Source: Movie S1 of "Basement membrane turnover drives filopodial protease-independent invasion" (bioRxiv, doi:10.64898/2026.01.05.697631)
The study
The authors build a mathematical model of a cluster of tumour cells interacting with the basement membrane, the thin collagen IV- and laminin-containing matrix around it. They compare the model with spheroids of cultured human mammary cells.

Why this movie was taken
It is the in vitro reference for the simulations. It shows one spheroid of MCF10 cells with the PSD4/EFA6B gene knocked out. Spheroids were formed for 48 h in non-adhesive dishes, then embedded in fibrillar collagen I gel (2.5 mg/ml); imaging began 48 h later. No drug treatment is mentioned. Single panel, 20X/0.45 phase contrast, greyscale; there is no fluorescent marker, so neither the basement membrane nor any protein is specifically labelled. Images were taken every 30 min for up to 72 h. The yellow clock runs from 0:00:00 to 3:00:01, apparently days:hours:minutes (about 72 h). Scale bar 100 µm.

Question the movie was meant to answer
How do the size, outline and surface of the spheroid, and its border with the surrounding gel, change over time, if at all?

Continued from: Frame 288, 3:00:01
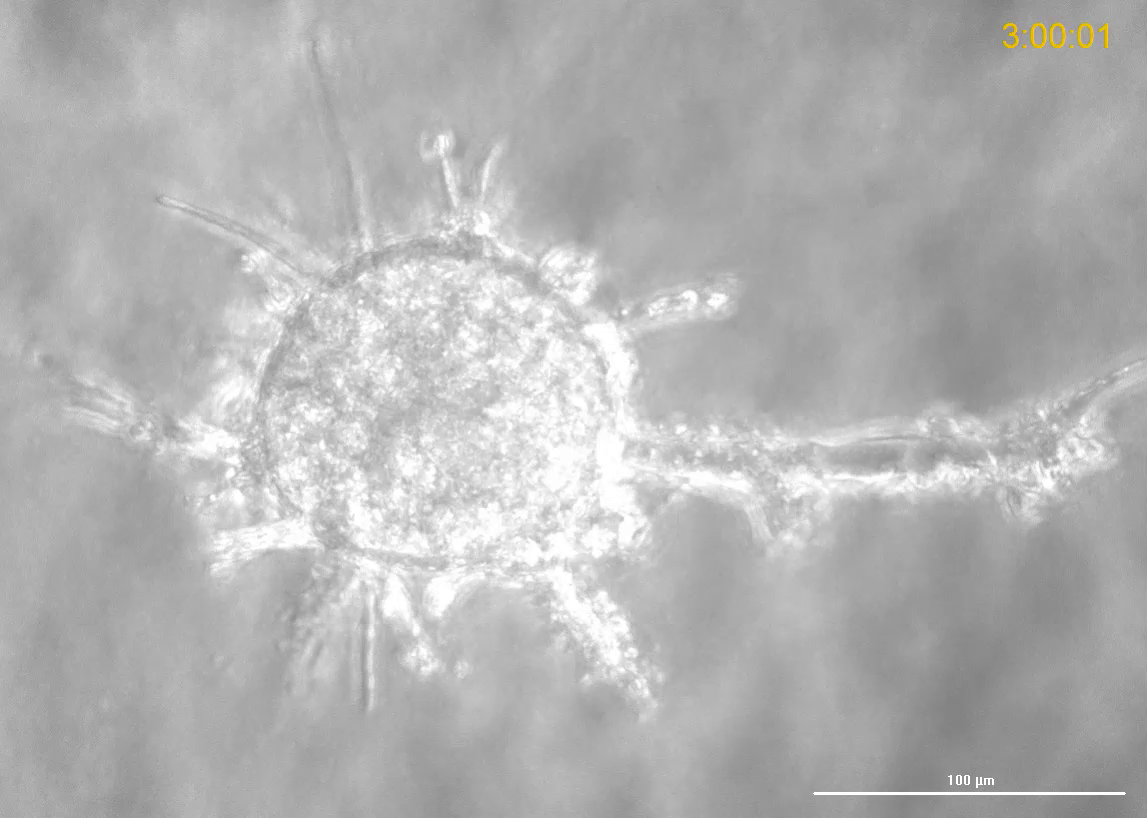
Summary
Mammary epithelial cells in a spheroid are held together by junctions and normally confined by a basement membrane. To invade, they must open that boundary, grip collagen and bring their bodies through. This PSD4/EFA6B-knockout cluster began round and contained, about 65 µm across. Over the first 9 h it enlarged and its surface cells extended short, transient processes. By 18 h a cell-sized mass protruded at one site through a probable local breach. It cycled between rounded and spiky shapes without migrating away, then merged back into the flank by about 54.5 h.

The future main strand began beside that outlet as a thin process that collapsed at 26 h and regrew along the same line by 28 h. It and other strands then thickened: thin fronts probed, retracted and re-extended while granular, probably cellular, material filled in behind. The main strand reached about 65 µm at 36 h, 130 µm near 54.5 h and more than 150 µm by 72 h, after its fine tip had left the field. Other flanks also formed filled stubs. The body grew steadily to 105–115 µm, probably through proliferation, with no clear detachment: this looks like collective invasion.

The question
The movie answers clearly for size, outline and surface, but only partly for the border. The spheroid enlarges throughout, to roughly 1.7 times its starting diameter in projection. Its smooth round outline (0:00:00) becomes angular with thin spikes and one cell-sized protrusion (0:18:00), then carries several thick strands (1:12:01), a dominant strand (2:06:31) and processes all around (3:00:01). The rim is lost around the main outlet but persists between protrusions elsewhere. Whether that loss is basement-membrane rupture cannot be shown without a label, and fibre pulling is inferred. With one spheroid and no wild-type control, the movie cannot attribute invasion to EFA6B loss; in another study, knockout MCF10A aggregates formed branched outgrowths about four times as often as wild type, without faster proliferation (PMC8044243).

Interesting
1. The main strand arises beside the first breach, and neighbouring exits cluster there. One breach may weaken nearby matrix or leave aligned collagen. Confidence is moderate, because this is one spheroid. Test by laser-cutting the rim at a chosen site while imaging labelled laminin and collagen by reflection, with and without protease inhibitor.

2. Some surface cells extend long fine processes, about 50–65 µm at 72 h, where the rim still looks continuous. Reaching the collagen may therefore be easier than moving a cell body through, with nuclear passage or gap widening as the limit. In carcinoma spheroids, protrusions of 30–100 µm cross the basement membrane before cells do (PMC10605924), and its perforations widen with time (PMC9498339). Confidence is moderate; out-of-plane gaps could be missed. Test with nuclear, actin and laminin labels in 3D, while altering myosin or protease activity.

3. Twice a process collapsed, left a remnant at its tip, and a new one regrew to that remnant within about two hours: the future main strand (26–28 h) and the short lower strand (58–60 h). A failed probe may thus prepare a path through retained adhesions or remodelled collagen. Confidence in the sequence is fair, in the mechanism low, as a thin link could have stayed out of focus. Test with membrane label and collagen reflection, blocking integrin β1 or proteases after collapse and scoring whether regrowth still follows the old line.

